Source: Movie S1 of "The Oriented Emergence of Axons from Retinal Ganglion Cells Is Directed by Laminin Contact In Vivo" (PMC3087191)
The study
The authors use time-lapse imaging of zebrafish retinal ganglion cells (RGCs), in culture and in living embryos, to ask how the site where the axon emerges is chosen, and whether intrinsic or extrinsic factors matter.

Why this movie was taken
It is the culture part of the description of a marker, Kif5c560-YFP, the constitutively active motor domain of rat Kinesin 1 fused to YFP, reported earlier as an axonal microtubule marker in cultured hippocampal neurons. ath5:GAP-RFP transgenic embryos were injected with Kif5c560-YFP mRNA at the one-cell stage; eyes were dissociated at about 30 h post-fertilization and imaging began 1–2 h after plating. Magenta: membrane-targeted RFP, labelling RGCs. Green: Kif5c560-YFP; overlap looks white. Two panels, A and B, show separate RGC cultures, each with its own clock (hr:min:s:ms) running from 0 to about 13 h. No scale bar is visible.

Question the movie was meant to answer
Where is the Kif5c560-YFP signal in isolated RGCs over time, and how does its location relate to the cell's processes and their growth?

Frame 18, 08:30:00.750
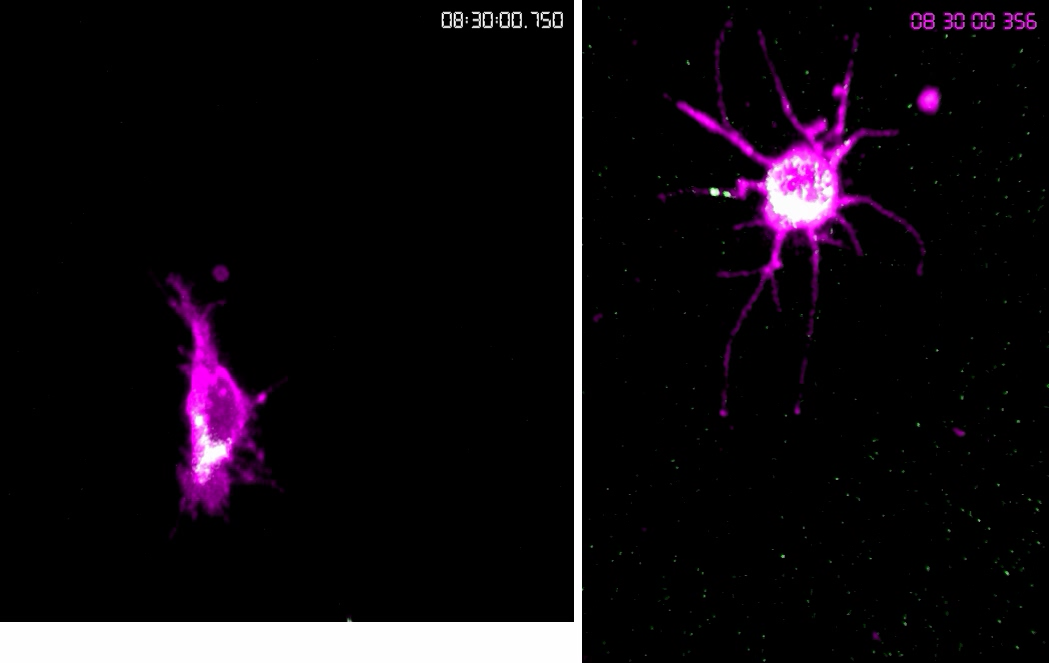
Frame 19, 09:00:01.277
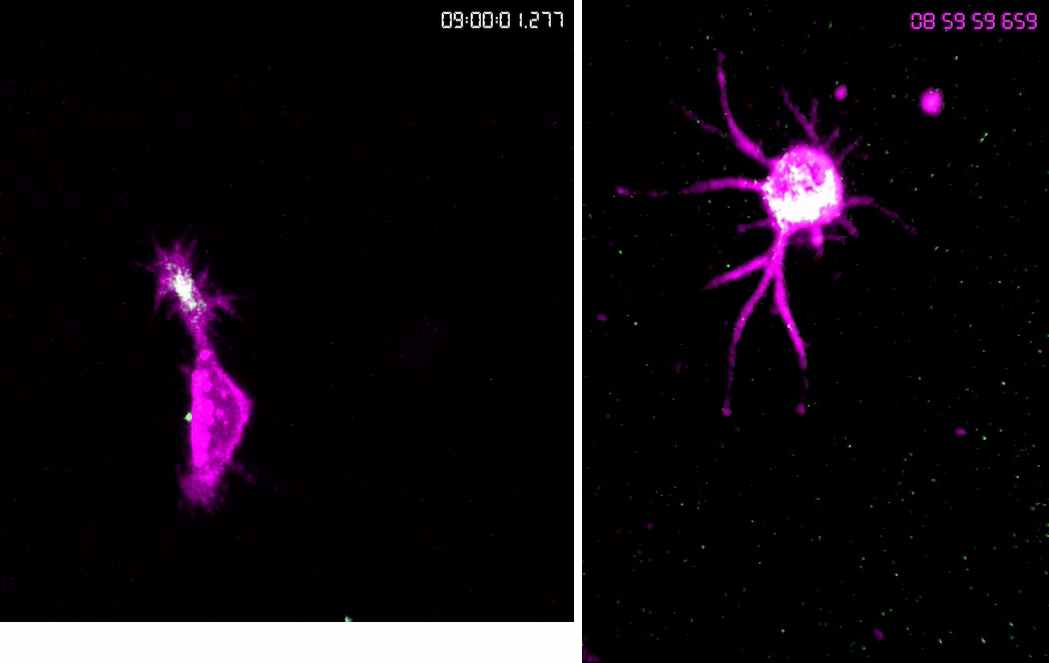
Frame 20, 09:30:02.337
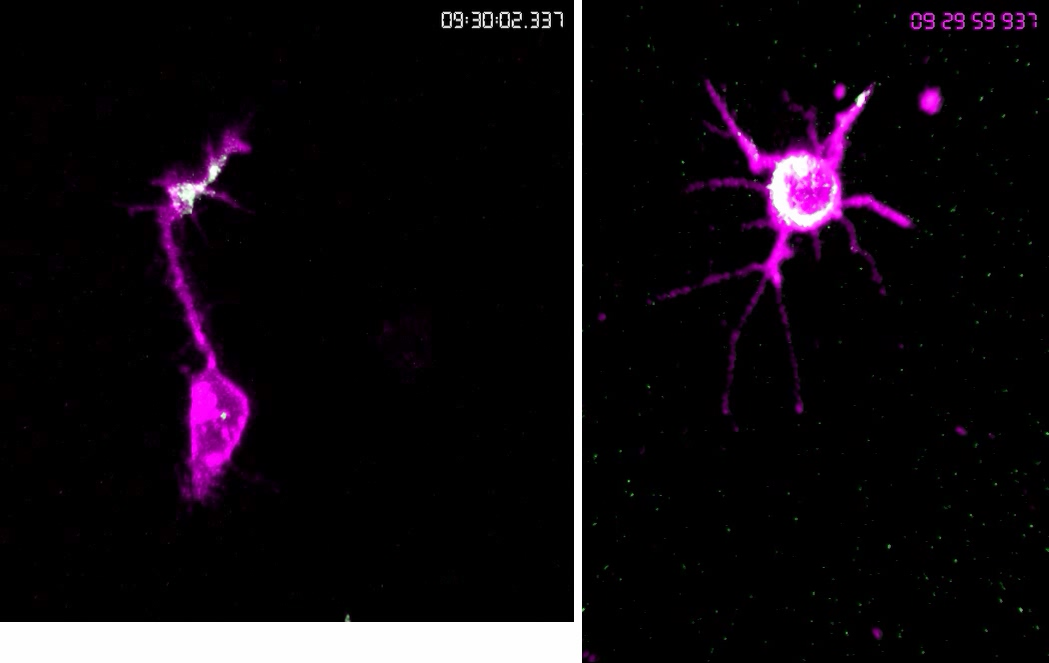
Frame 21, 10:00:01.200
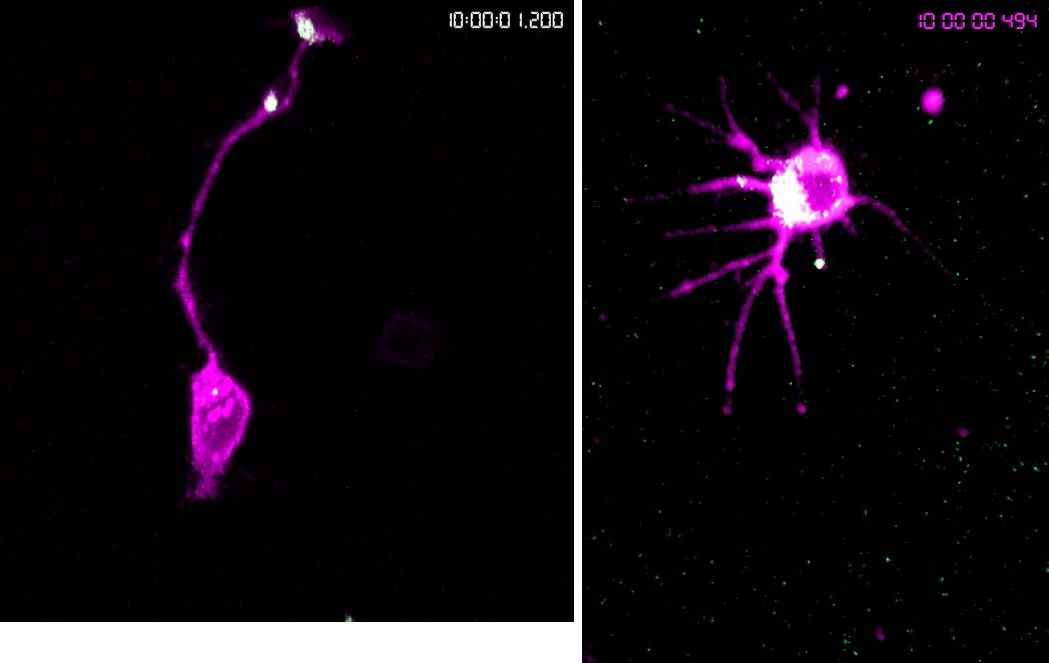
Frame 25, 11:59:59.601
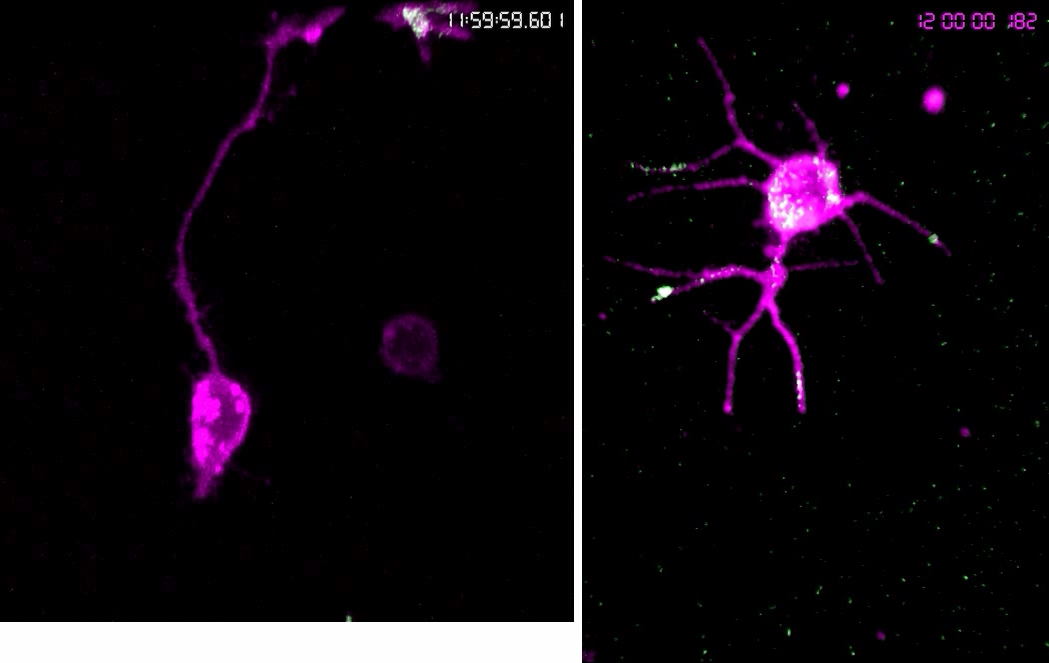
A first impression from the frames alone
The neurite that later wins already has a fixed tip hours before it retains the motor. Seen: one lower neurite tip in B reaches a point at 07:30 and stays there until 12:30. The neighbouring lower tip is fixed from 08:30 to 13:00. Over the same hours other neurites grow, collapse and re-form, and motor comes and goes. The left tip lets go between 12:30 and 13:00, just after its branch filled and emptied. In A, the upper process reaches about its 03:30 extent and roughly holds it until 08:30 while motor is mostly elsewhere; this process becomes the long one. By the earlier summary, B's lower process wins from 16:30 (those frames are not in these sheets, and which branch persists is not certain). Inference: a stable adhesion or stabilized shaft may be the memory that motor swings test, so persistence of a process may predict the axon earlier than Kif5c560 does. The notes treated these tips only as not lengthening.

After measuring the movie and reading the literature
Stuck neurite tips do not reliably become axons
In one cultured fish retinal neuron, two thin processes held by their tips to fixed spots for hours and one of them later became the axon, but a third such process, in another film of the study, did not, so 1 of 3 held tips won and holding still was not a reliable sign of the winner.

The decisive tests could not be run: many cells scored for tip dwell against axon fate, an adhesion marker, and release of a held tip. What follows rests on three cells, of which two had tips held to a point.

The first reader saw that in cell B two lower neurite tips stay fixed for hours while others come and go, and proposed that persistence marks the future axon before the motor does. The observation holds, well for the right tip and less well for the left. After alignment to debris, the right tip lies within about 1 px in x and 3 px in y in every frame from 19 to 30, and can be followed from about 08:30 to 15:00. Most other directions around the cell vary by tens of pixels. The left tip is held by eye from 07:30 to 12:30, but several automated readings scatter. It lets go just after its branch filled with motor. The late frames, which the first reader lacked, show that the right branch sprouts past the fixed point at 15:30 and becomes the axon. Motor first came to it 2.5 h after the tip arrived.

As a predictor, persistence does poorly: 1 of 3 point-held tips became the axon. B's left tip lost. In Movie S15 a neurite settles on a bright spot by about 04:00 and remains or returns there to the end through two motor visits, yet the axon comes from a neurite whose tip had been moving. In cell A both poles are held roughly, and the winning one had already received motor.

Evidence against my reading: cells carry about ten or more neurites, so 1 of 3 could still be an enrichment; S15 has a different substrate, and I tracked its spot, not the neurite end. A weak bias therefore remains open.

The best reading is ordinary sticking to the substrate, which preserves a neurite but does not reliably choose it. Adhesion is inferred. An unseen laminin-like patch is possible, although nothing was visible at the sites beforehand and laminin beads act within one 30 min time point.

The passages and figures I opened do not describe these held tips, though the paper proposes that laminin captures and stabilises a contacting process. The still for Movie S1 (probably mmc2.jpg) was not opened. Later work ties axon choice to reduced microtubule flow, which is not yet reduced in neurites that hold the motor transiently.

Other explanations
(1) Persistence biases or predicts the axon before Kif5c560: about 20%. For: B right branch, 2.5 h before first motor and about 7 h before stabilisation; winner also a long-held process in A. Against: 2 of 3 point-held tips lost; in A the opposite pole was also held and the winner had motor early. (2) Unseen laminin-like contact at B's anchors: about 10%. For: a fixed point contact followed by an axon. Against: laminin beads transform a neurite within one 30 min time point, whereas motor took 2.5 h to reach this tip; nothing is visible there beforehand, though an unlabelled patch would not show. (3) Drift, crop or repeated frames: under 3%; registered debris, moving neighbours and changing frames speak against it. The nearly equal height of B's two tips is unexplained. (4) Stable shaft microtubules rather than tip adhesion: remaining 7%, not testable here.

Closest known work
Nearest, opened in passages: PMC3087191 (source). Same cells and marker; laminin contact captures a neurite and draws Kif5c560. Left as new: only the description of tips holding one point on poly-L-lysine without an applied cue, in 1 cell, and that 1 of 3 held tips won. PMC9635826 (passages opened): locally anchoring microtubules steers Kinesin-1 into a rat hippocampal neurite; intracellular immobility, not tip position. PMC9635824 (passages opened): retrograde microtubule flow is not slower in neurites with transient caKIF5C and slows only at axon formation; tip holding not addressed in the passages read. Abstracts only, not opened: PMC12385866 (neurite length and elongation timing), PMC3310070 (geometry constraints), PMC8714070 (branch origin and stability).

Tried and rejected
Skeleton end-point linking as a null: rejected, because it missed a tip seen by eye (left anchor found in 4 frames). Sector extents: usable for the right tip, not for the left, whose sector jumped with neighbours and the deposit below. S15 registration: two of three fiducials failed; the remaining one is well correlated only from frame 8-9. Visible deposit at B's anchors before arrival: not found. No chance rate for a held tip becoming the axon could be obtained.

